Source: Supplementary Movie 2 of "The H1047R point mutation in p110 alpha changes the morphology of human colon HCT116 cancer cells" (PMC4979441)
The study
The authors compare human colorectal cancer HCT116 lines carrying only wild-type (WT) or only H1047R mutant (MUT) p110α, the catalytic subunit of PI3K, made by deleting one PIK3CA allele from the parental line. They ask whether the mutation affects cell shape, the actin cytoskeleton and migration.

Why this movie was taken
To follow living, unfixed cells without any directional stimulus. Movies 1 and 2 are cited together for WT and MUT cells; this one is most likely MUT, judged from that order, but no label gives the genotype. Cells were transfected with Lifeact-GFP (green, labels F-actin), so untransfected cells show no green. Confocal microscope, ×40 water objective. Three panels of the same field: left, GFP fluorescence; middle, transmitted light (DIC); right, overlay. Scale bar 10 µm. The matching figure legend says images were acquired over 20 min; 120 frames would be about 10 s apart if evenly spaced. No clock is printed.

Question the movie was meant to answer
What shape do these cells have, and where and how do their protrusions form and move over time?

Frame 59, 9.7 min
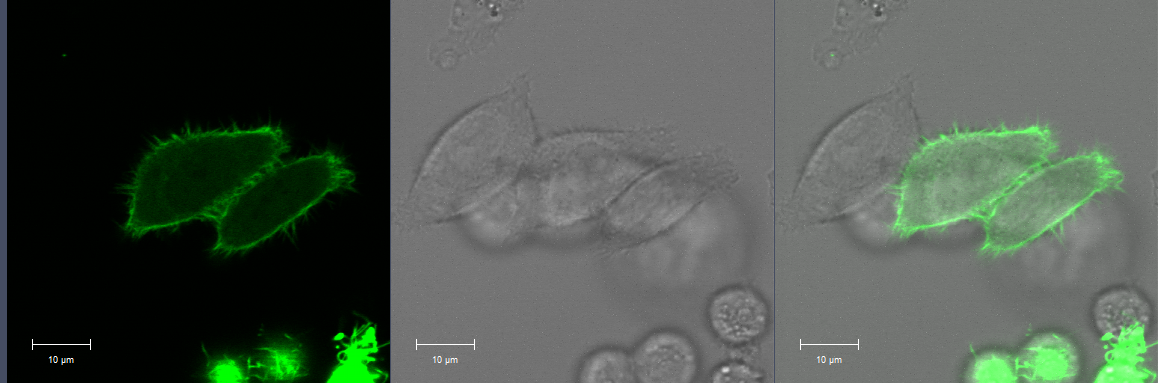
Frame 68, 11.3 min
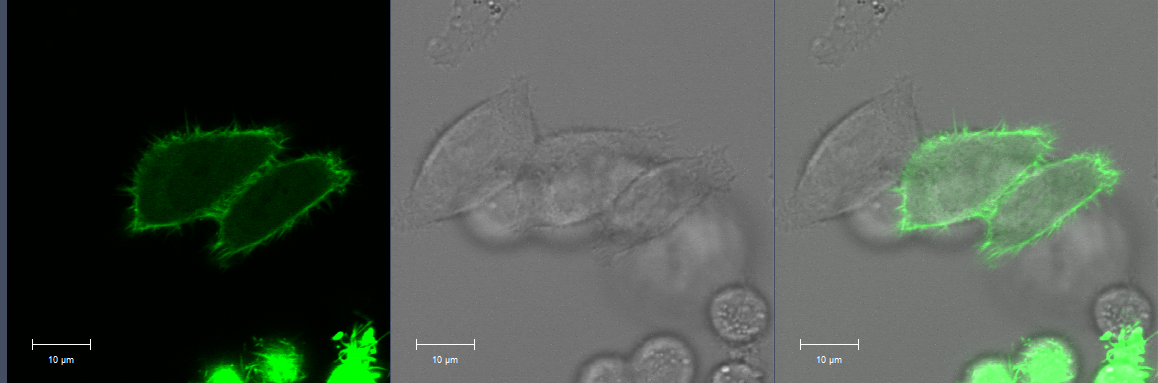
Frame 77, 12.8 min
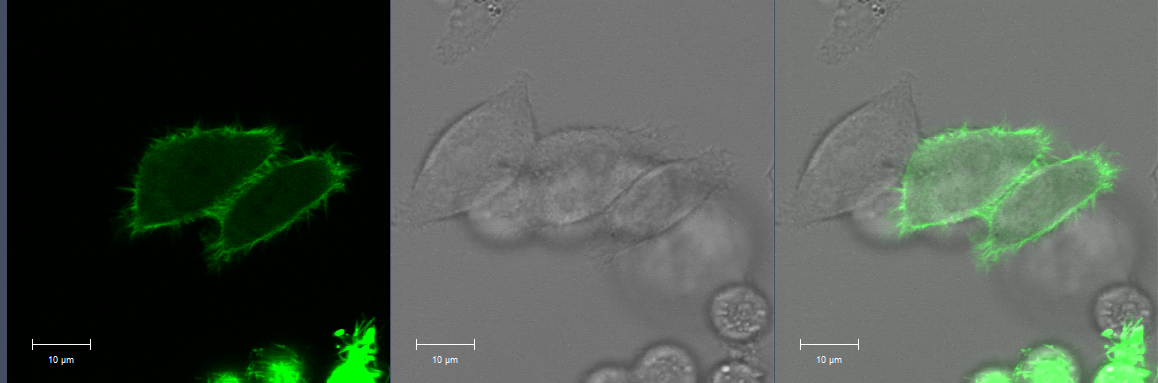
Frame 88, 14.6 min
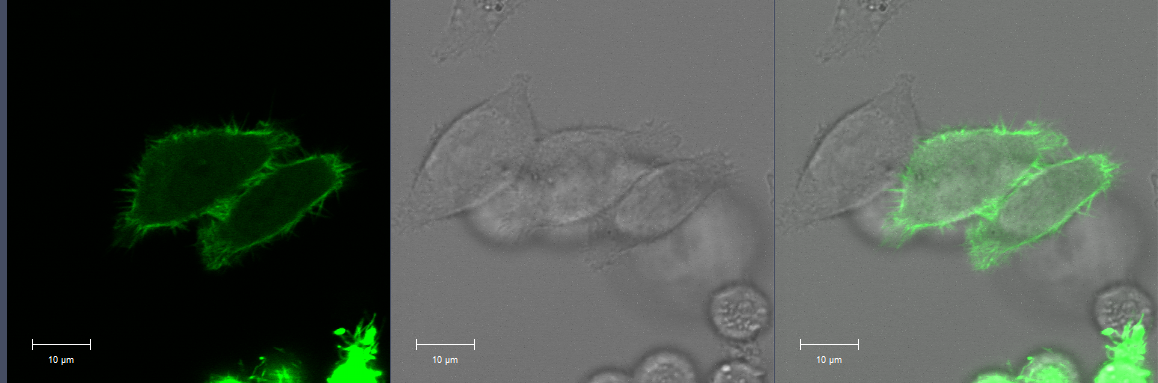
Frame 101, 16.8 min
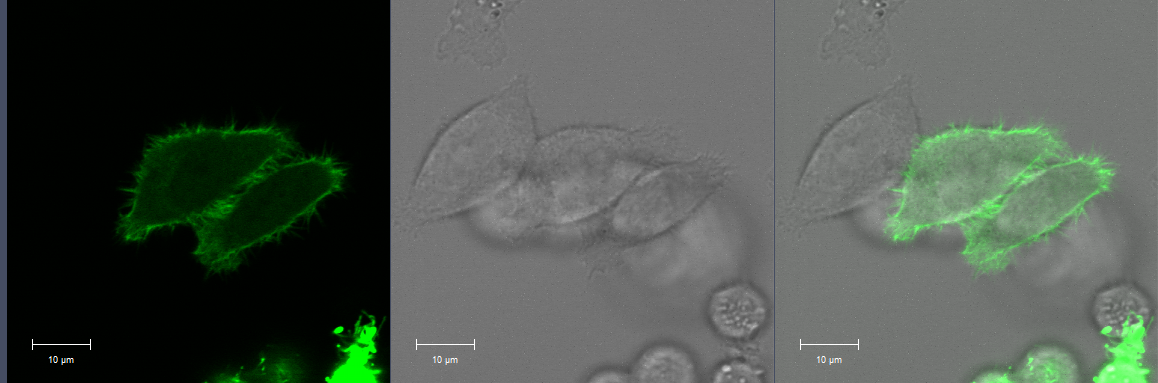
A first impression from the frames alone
The two poles of one cell swap protrusive roles without a cue, and the new sheet comes before the old cap withdraws. Seen: the tapered end retracts, grows a brush of parallel spikes (about 10-12 min), then a curved outline (about 12.3 min), then a dense F-actin meshwork (13.4-14.6 min). The opposite cap withdraws mainly after about 15.5 min, and the body does not move. Established elsewhere: cell poles can compete for Rac, membrane tension or actin, and PI3K activity can favour several fronts. Inference: this may be a polarity reversal caught midway, or a state with two fronts. The order argues against cap withdrawal freeing the resources that built the sheet, and fits better with the new front inhibiting the old one.

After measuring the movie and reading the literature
Actin sheet moves between ends of cancer cell
In one colon-cancer cell, most of the ruffled actin sheet at one end was gone before a new sheet formed at the other end, although the old end's spiky tip pulled back last.

What could not be tested comes first: there is one switch, in one of two measurable cells in one field, with no z-stack, signalling reporter or inhibitor. No mechanism and no effect of the mutation can be claimed.

The switch itself is visible. The small cell starts with a folded, ruffling actin cap at its upper-right end and a narrow taper at its lower-left end. The taper draws back, sprouts spikes at frames 59-70, gains a faint curved veil at frames 74-78 and becomes a dense meshwork by frames 82-88. Transmitted-light texture in that zone falls by half and returns, while an empty control stays low, so the sheet is not just an effect of optical sectioning.

The claimed order holds for only part of the old end. The first reader began at frame 59, when the ruffled cap was already a spiky remnant. Beyond the body and with thin spikes removed, 58-64% of cap-area loss is complete by frame 46 and 68-80% at onset of the new sheet, at four of four thresholds. Some of that loss is the body filling the cap. Against my reading, the old tip does retreat only after frame 95, by about 2 µm, and transmitted-light texture there also falls late. But the body's edge retreats 1.5 µm with the tip, and the body centre moves back toward the new sheet while the neighbour does not. The late event therefore looks largely like a shift of the cell.

So the order does not favour a new front inhibiting the old one over freed resources, nor prove the reverse. In the neighbour, its two end regions rise and fall together (level correlation 0.90), which is not alternation, though one region borders the small cell and its timing depends on threshold. This synchrony leaves room for a shared influence or a small focus change; a round cell's sharpness varies by about 10%.

In the wild-type movie no polar sheet was seen in sampled frames. One field per genotype cannot show a genotype difference.

The paper says mutant cells protrude mainly at two ends and marks the cap, without timing. Its supplement gives 10 min, its legend 20. The nearest paper opened describes melanoma cells with lamellipodia at opposite ends alternating; others describe delayed opposite-end repolarisation and spontaneous cycles of about ten minutes. This is a real single example of known behaviour, with the proposed mechanism unsupported.

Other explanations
1. New front inhibits the old one (first reader): about 10-15%. For: tip retreat and DIC texture loss after frame 93-95 follow sheet growth. Against: about 70% of cap-sheet area loss predates it; much of the late retreat goes with body displacement.
2. Cap loss frees resources for the new sheet: about 20% as a contributor. For: order; the cap derivative leads with r = -0.62 at 40 frames, the edge of the lags tested, threshold 18. Against: falls to -0.33 at threshold 35; positive at lag 0; the taper shrinks while the cap is being lost; one episode, no significance test.
3. Focus shift revealing an existing sheet: about 10-15% as a substantial contributor. For: three sites in two cells regrow together; diffuse glow precedes the sharp sheet; sharpness peaks near frames 92-100. Against: DIC texture in the sheet zone falls and returns against a flat empty control; body areas stay within about 10%.
4. A shared trigger on both cells: about 10%. For: near-synchrony. Untestable; no stimulus recorded.
Percentages for 2-4 are for contributions and can overlap.

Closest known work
Nearest: PMC5436877 (opened in passages) describes melanoma cells with two lamellipodia at opposite ends oscillating out of phase, marked by PI3K hot spots; a PI3K-enriched, PTEN-low line shows more oscillatory and persistent cells. Same: elongated cancer cells, alternating poles. Differs: patterned fibronectin posts, PI3K readout. Left as new: only one HCT116 example with finer actin views.
PMC7153896 (opened in passages): MDA-MB-231 on microlanes lose polarity at one end, then repolarise to the other after a delay. Same order; differs in confinement and reversals of about 100 min.
PMC3914813 (opened in passages): spontaneous lamellipodium cycles, whole cycles about 10 min.
PMC13279283 (opened in passages): local Rac/PI3K activation raises Rho at the opposite side; would support the first reader's mechanism but was not tested here.
PMC10449835, PMC10014943: search results only, not opened.

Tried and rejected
Off-axis kymograph; nuclear-texture tracking that slid along the axis, and a body-edge detector that jumped; radial outlines that leak at contacts, also in the WT lower cell, so no WT rate is claimed from all angles; DIC rigid registration without a common shift; DIC texture with a wrong panel offset of 363 px, repeated with 384 px. Pole cross-correlation is descriptive only.

